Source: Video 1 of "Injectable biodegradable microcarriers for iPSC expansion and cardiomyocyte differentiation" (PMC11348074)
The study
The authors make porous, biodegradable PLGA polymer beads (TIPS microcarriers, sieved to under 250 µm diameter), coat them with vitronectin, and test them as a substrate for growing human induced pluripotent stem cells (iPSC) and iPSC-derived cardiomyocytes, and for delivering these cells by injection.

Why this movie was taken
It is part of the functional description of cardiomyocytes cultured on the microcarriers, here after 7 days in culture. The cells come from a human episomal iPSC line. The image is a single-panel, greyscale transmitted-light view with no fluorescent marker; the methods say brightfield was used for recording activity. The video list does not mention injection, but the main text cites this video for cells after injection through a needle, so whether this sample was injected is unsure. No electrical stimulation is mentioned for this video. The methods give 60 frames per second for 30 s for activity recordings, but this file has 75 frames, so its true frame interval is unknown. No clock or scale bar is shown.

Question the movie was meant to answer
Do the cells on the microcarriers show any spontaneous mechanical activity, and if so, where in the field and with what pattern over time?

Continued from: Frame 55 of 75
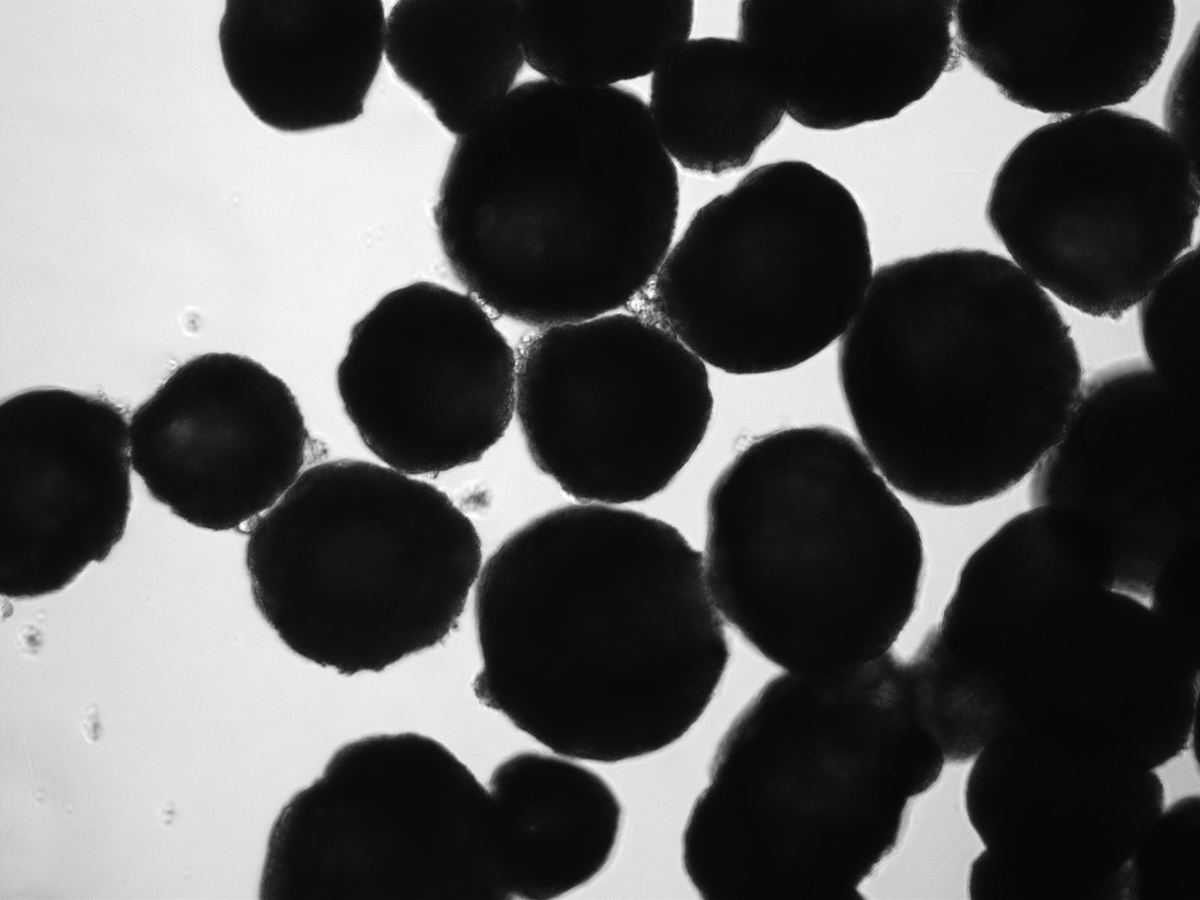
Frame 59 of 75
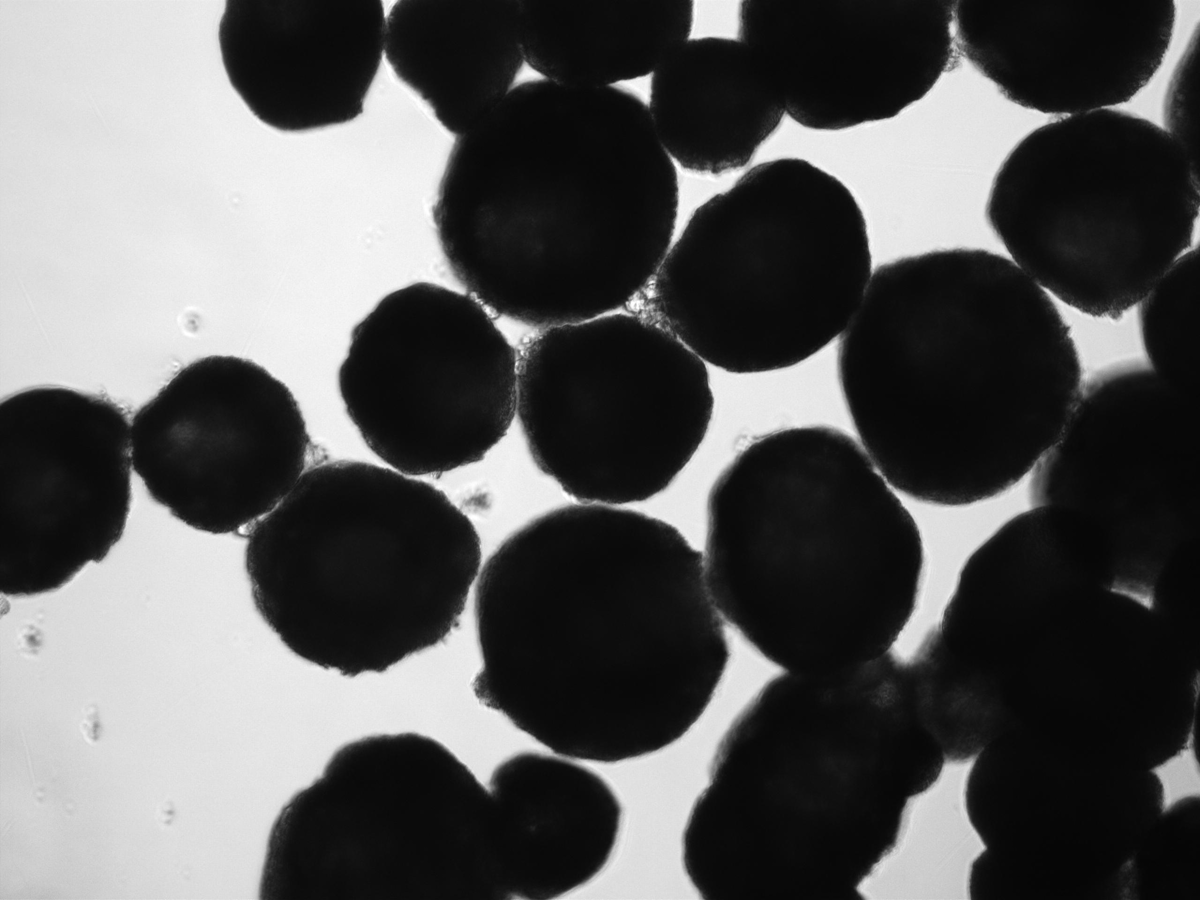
Cardiomyocytes at the contact between the middle and inner carriers of the chain are probably contracting again. The middle carrier holds at first, then moves toward the inner one from about frame 57, which squeezes the tissue between them. The inner carrier yields only a little. The outer carrier swings the opposite way in the same frames, taking its attached body with it while the open-area loose bodies stay put. The frame 25 contraction had the same directions, so this site also repeats, which argues against settling and supports levering about the outer contact.

The two chain strokes start about 35 frames apart, roughly twice the interval between the cluster's shared steps. Each follows one of those steps by about six frames, while the step at frame 33 was followed only by a very faint twitch near frame 42. Excitation might reach the chain fully only on alternate beats, or the chain may have its own slower pacemaker; two clear strokes cannot decide. The egg-shaped carrier and the large upper one still drift slightly outward, consistent with the cluster finishing its relaxation, and the small left-hand carrier edges slightly inward.

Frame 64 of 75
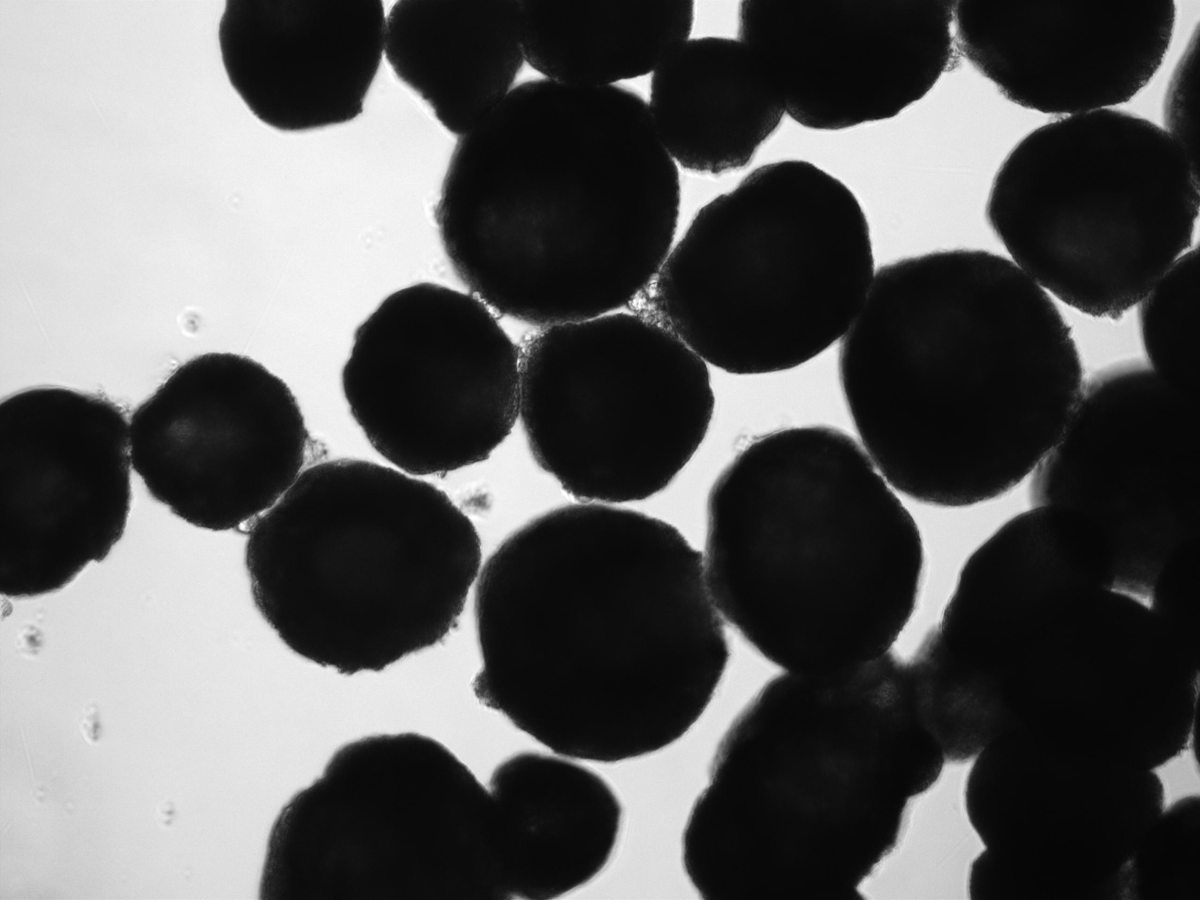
Cardiomyocytes in the central cluster probably contract together a fourth time. Their carriers hold nearly still until the last two frames, apart from a slow inward drift of the small left-hand one. After a faint start at frame 63, the small carrier, the large upper one, the egg-shaped one with its clump and, less far, the large bead beyond step toward the crowded side; the lower central one also moves only a little. Open-area loose bodies and lower carriers stay put. The steps are now about 16, 18 and 13 frames apart, so the beat recurs but is less regular than I suggested.

The small carrier made no outward pull of its own in this cycle, so its site does not respond to every shared contraction.

The chain contact is probably relaxing meanwhile: after reaching its most contracted position at frame 60, the middle carrier moves back outward from frame 61, more slowly than it came in, and the inner one recoils slightly. Because this release begins before the cluster steps, the cluster's pull is unlikely to trigger it.

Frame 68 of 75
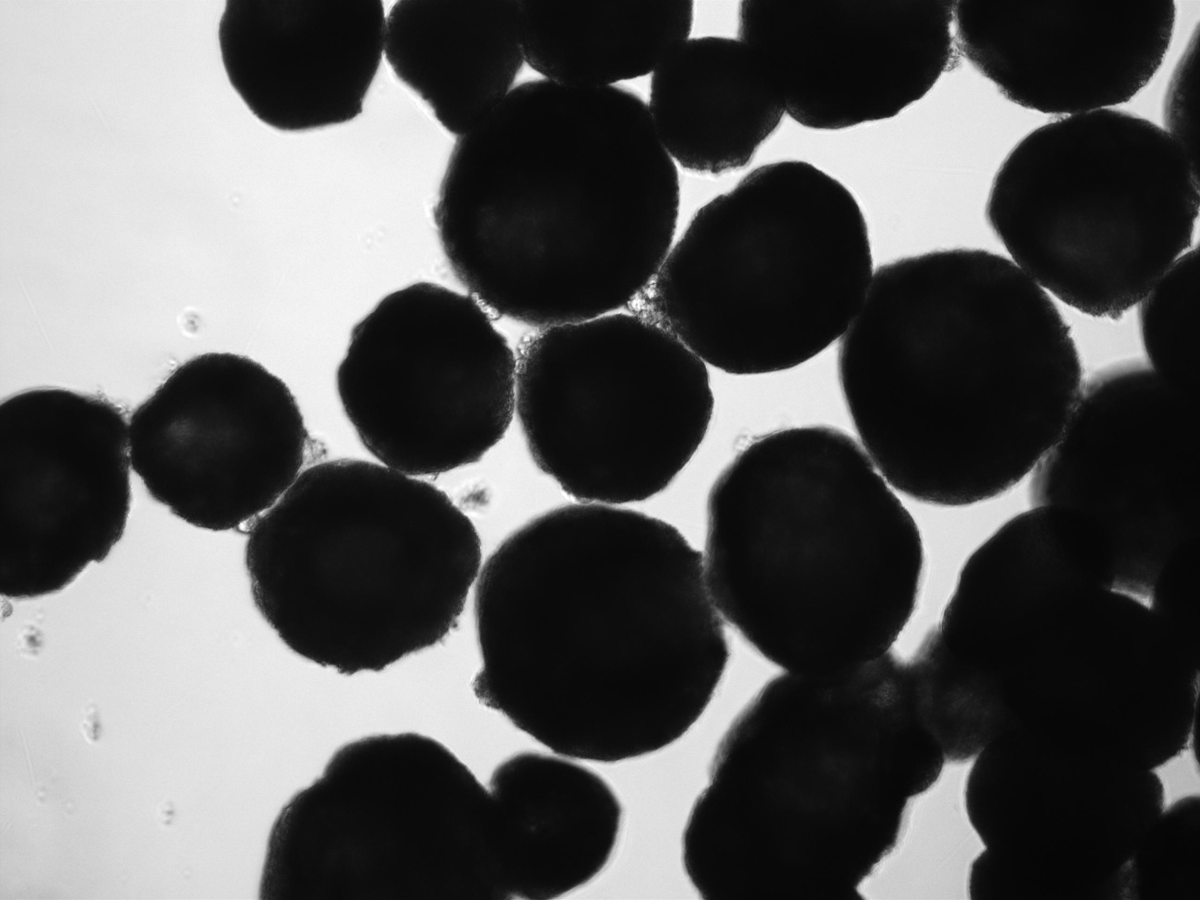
The cardiomyocytes driving the shared pull are probably relaxing, and another group is probably starting to pull the small left-hand carrier outward again. After the shared step, the cluster holds for about two frames, the egg-shaped carrier edging slightly farther. The large upper carrier and the egg-shaped one with its clump then return outward in the last two frames, as expected if calcium clearance releases myosin and stretched tissue recoils.

The small carrier moves outward slightly at first and mostly in the last two frames, about three times as far as those neighbours and already past its recent resting place. So a slit reopens between it and the lower central carrier, and it is not merely carried along. The granular cells again stay with the lower central carrier. The loose body below turns outward before the small carrier does, as it did at frame 18.

This outward pull begins within about three frames of the shared step, as it did after frame 17. It came later after frame 33 and was not clearly seen after frame 51, so coupling looks inconsistent. The chain stays nearly still, and which cells pull is hidden.

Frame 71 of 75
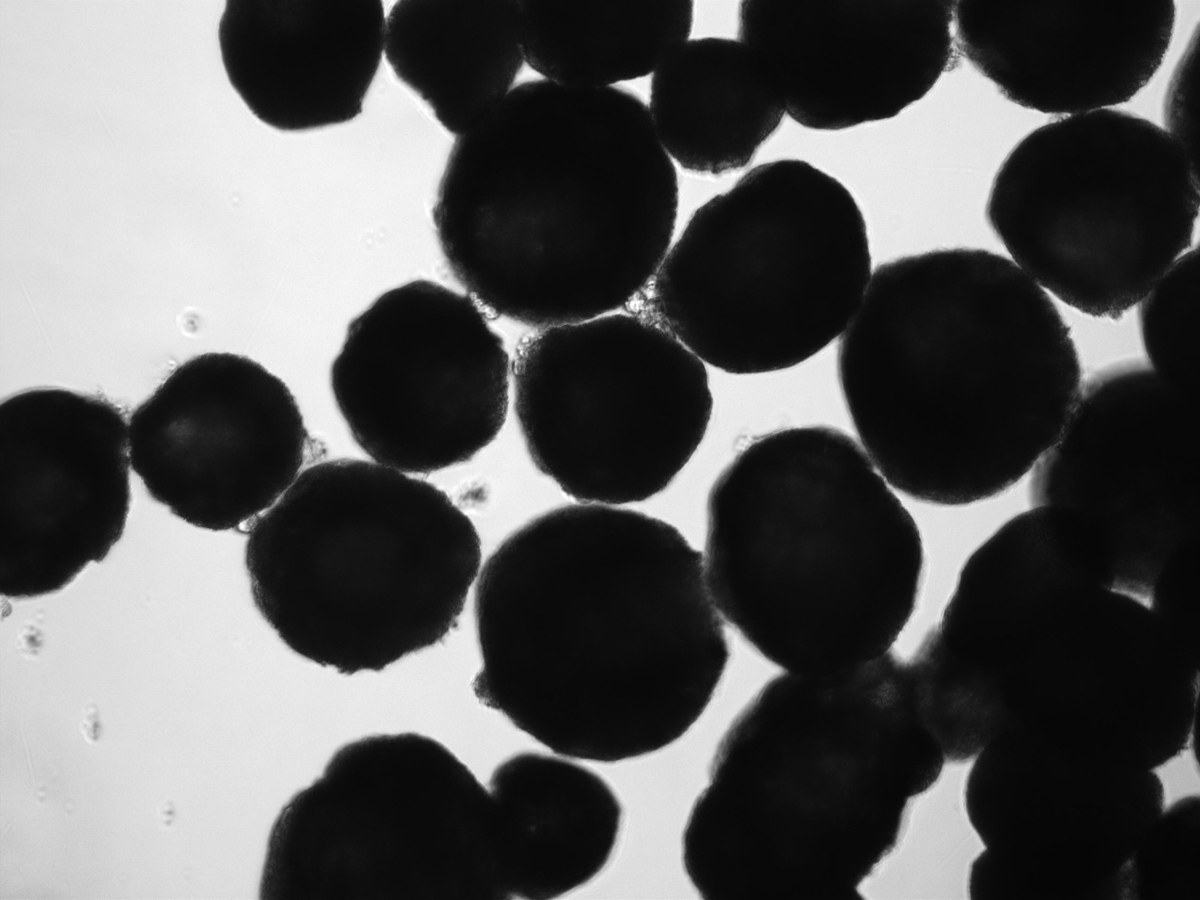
The small left-hand carrier of the central cluster continues its outward stroke, probably because cardiomyocytes elsewhere on it are still contracting. Its largest step comes in the first frame and the next two are smaller, while the lower central carrier moves little and the slit between them widens. Slowing alone could be passive recoil, but the carrier is now far beyond its resting place between beats and close to the outermost point it reached at frame 23, so the slowing is more likely a contraction nearing its peak.

Rounded cells in the slit stay attached to the lower central carrier and become better exposed, again placing the force-bearing cells elsewhere, probably on the hidden bead faces or at another contact.

The egg-shaped carrier and the large upper one also drift outward by small, similar amounts, shrinking toward rest, consistent with the tail of the cluster's fourth relaxation. The chain and the open-area loose bodies stay essentially still, so no new shared contraction has begun.

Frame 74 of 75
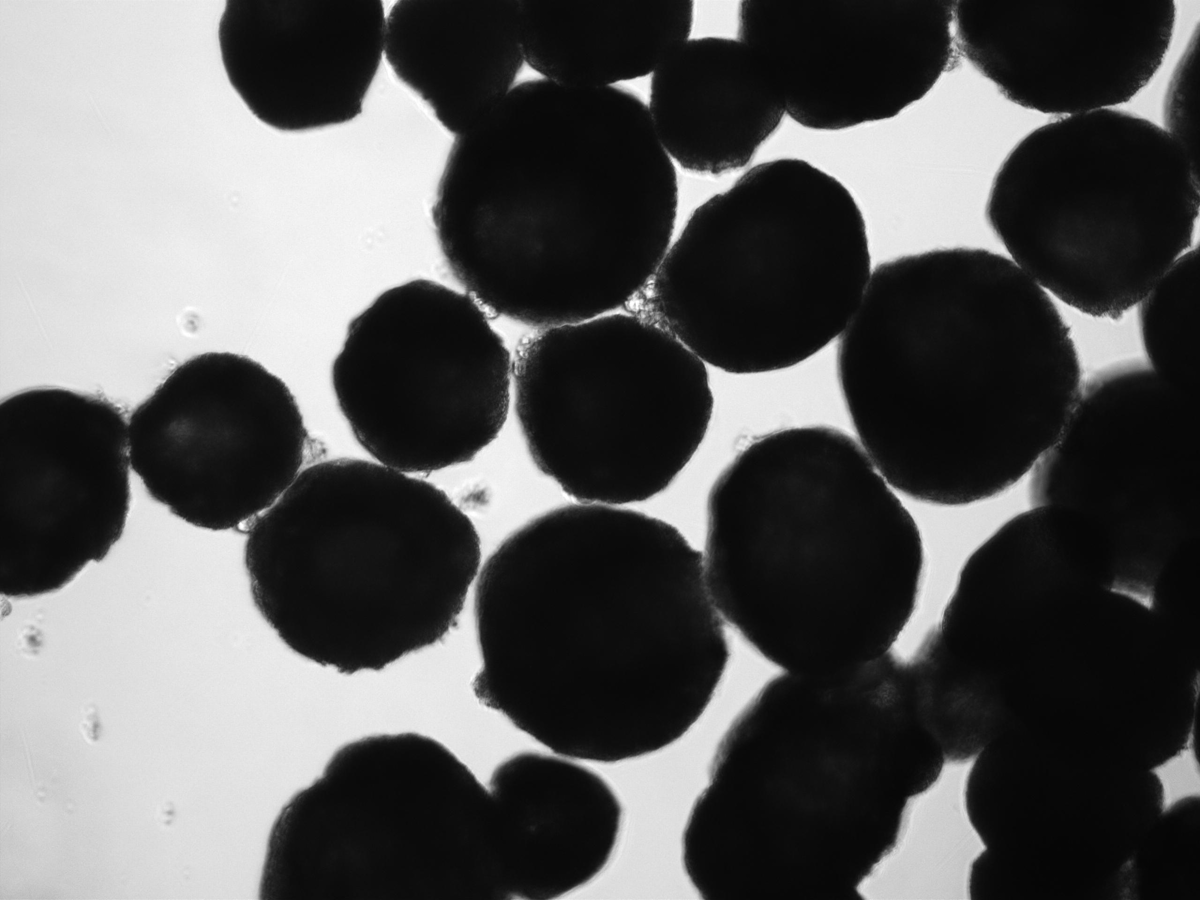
The cardiomyocytes that pulled the small left-hand carrier outward are probably starting to relax. Its outward travel ends around frame 72, then it turns back toward the lower central carrier, mainly in the last frame, so the slit narrows. The turn is small but clear beside the near-stillness of the lower carriers. It matches the reversals after frames 23 and 47, when a slow inward return followed each outward stroke. Clear outward pulls have begun near frames 19, 40 and 66, so this site repeats without keeping a fixed interval.

The lower central carrier also shifts slightly the same way in the last frame, as it did just before the shared steps at frames 33 and 51, so a new shared pull may be beginning. The large upper carrier and egg-shaped one show no step yet, and the chain and open-area loose bodies stay essentially still. Overall, repeated strokes and returns make spontaneous beating at several sites the best explanation, with loose coordination. Whether the sites are electrically coupled, and which hidden cells generate the force, cannot be read from bead motion alone.

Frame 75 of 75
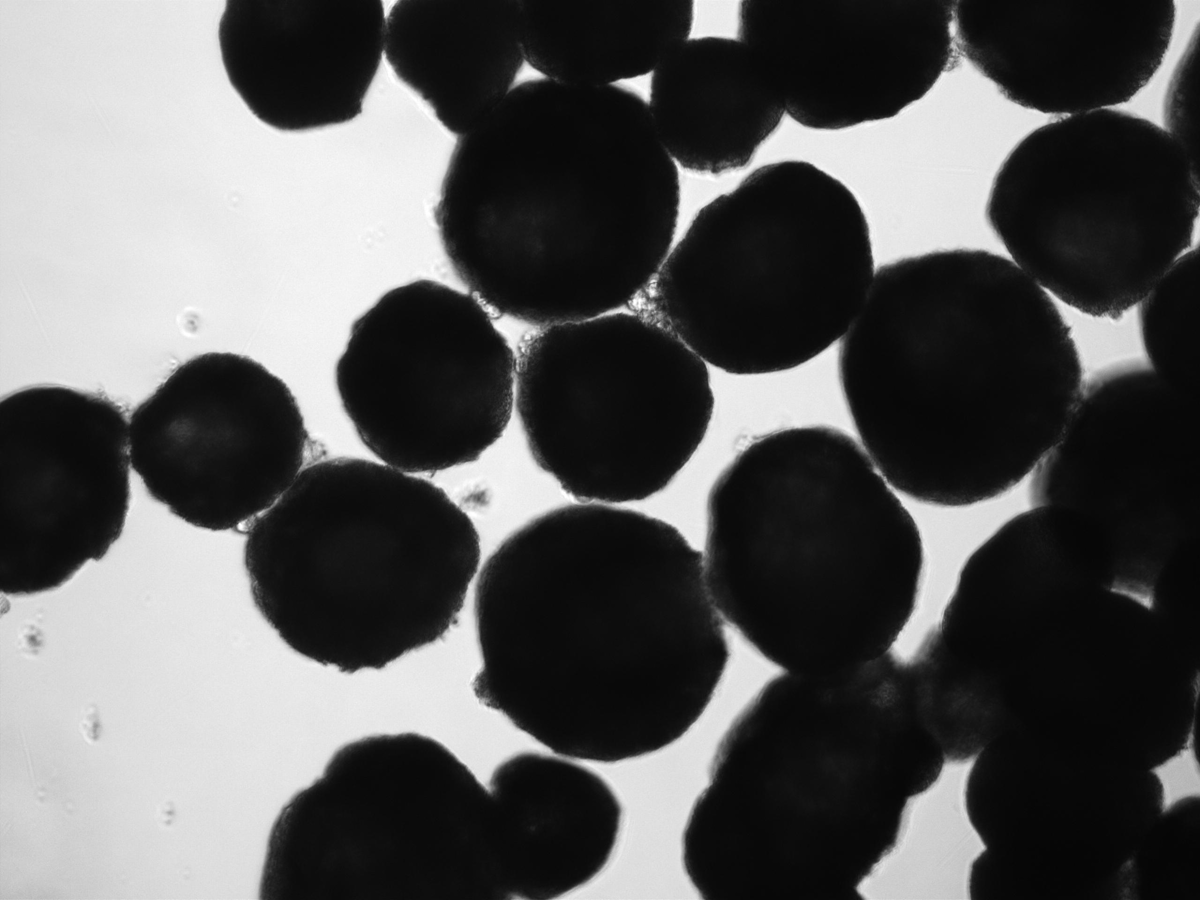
Cardiomyocytes in the central cluster probably contract together for a fifth time as the movie ends. The small left-hand carrier, the large upper one, the egg-shaped one with its clump and, less far, the large bead beyond all step toward the crowded side in a single frame. The lower central carrier moves less than most, so its gap with the small carrier narrows. The small carrier makes the largest step because it was already on its way back from its outward stroke, and the shared pull now adds to that return.

Shared steps are now about 16, 18, 13 and 11 frames apart: recurrent, with shorter recent intervals, but too few to call an accelerating rhythm. The chain stirs as well: the outer and inner carriers both shift upward while the middle one hardly moves, so its inner contact narrows slightly. That could be the start of a stroke there or a passive tug, and one step cannot show that excitation reached it. Open-area loose bodies hardly move, arguing against dish movement. The movie ends before relaxation, so spontaneous, irregular beating at several sites remains the best reading, with electrical coupling unresolved.

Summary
Cardiomyocytes cling to opaque polymer carriers, so their contractions show only as carriers being tugged and released. In such cells generally, pacemaker activity triggers calcium release, sarcomeres shorten, and tissue recoils once calcium is cleared. Times are frame numbers because the real interval is unknown.

In frames 1–5 the chain swung upward and slowed to a stop while unconnected carriers also shifted, so that is probably settling or recoil and not a beat. The central cluster drifted outward in the same frames much as it did after later beats, so it was probably relaxing from an earlier one. Several cluster carriers then stepped together toward the crowded side at 17, 33, 51, 64 and 75, rising within about two frames and returning more slowly, with peaks near 18, 34, 52 and 65–66. The small left-hand carrier was also pulled outward past its resting place (about 19–23, 40–45 and 66–72) and slid back slowly after each pull. At the chain's inner contact, the middle carrier was drawn in around 23–25 and 57–60 and released over the next several frames. Loose bodies in the open area hardly moved, which argues against dish movement.

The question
Answered for the main point: the cells most likely beat spontaneously. Carriers repeatedly jerk, pause and return more slowly while open-area loose bodies stay nearly put, and carriers in the study's day-10 movie move with the same fast pull and slower return. Activity is clearest in the central cluster (shared steps at 17, 33, 51, 64, 75), next at the small left-hand carrier, and less frequent at the chain's inner contact (25, 59). The lower carriers show no strokes of their own.

The pattern is recurrent but irregular, with shared steps 16, 18, 13 and 11 frames apart and only loose coordination between sites. The movie cannot give a beat rate, identify the contracting cells, show electrical coupling or tell whether injection mattered. The largest excursion is only about 7% of a carrier's diameter, and faint onsets may be a frame early or late.

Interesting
1. The chain contact contracted about 35 frames apart, roughly two cluster intervals, each time about six frames after a shared step; the shared step between them was followed only by a faint twitch near 42. Excitation may reach the chain fully only on some beats, or it may have its own slower pacemaker. Confidence is low, with two clear strokes. Longer recordings with calcium imaging, before and after a gap-junction blocker or cutting the connecting tissue, would separate these.

2. Visible granular cells stayed with the lower central carrier while the small carrier was pulled away from it (22, 43, 71). The force for that pull probably comes from cells hidden on the bead faces or at another contact, and the granular clumps may be weakly contractile or dead. Confidence is moderate about the motion, low about the cause. Confocal imaging of troponin, a viability dye and calcium could test this.

3. The small carrier's outward pull began about two, seven and three frames after the shared steps at 17, 33 and 64, and was not clearly seen after 51. Intermittent conduction between two groups of cells could explain this, but so could mechanical coupling: heart-cell spheroids with no direct contact can synchronise through a shared movable surface, with irregular spells (PMC8313529). Confidence is low. Calcium imaging of both carriers, then separating them without damaging the cells, would help decide.

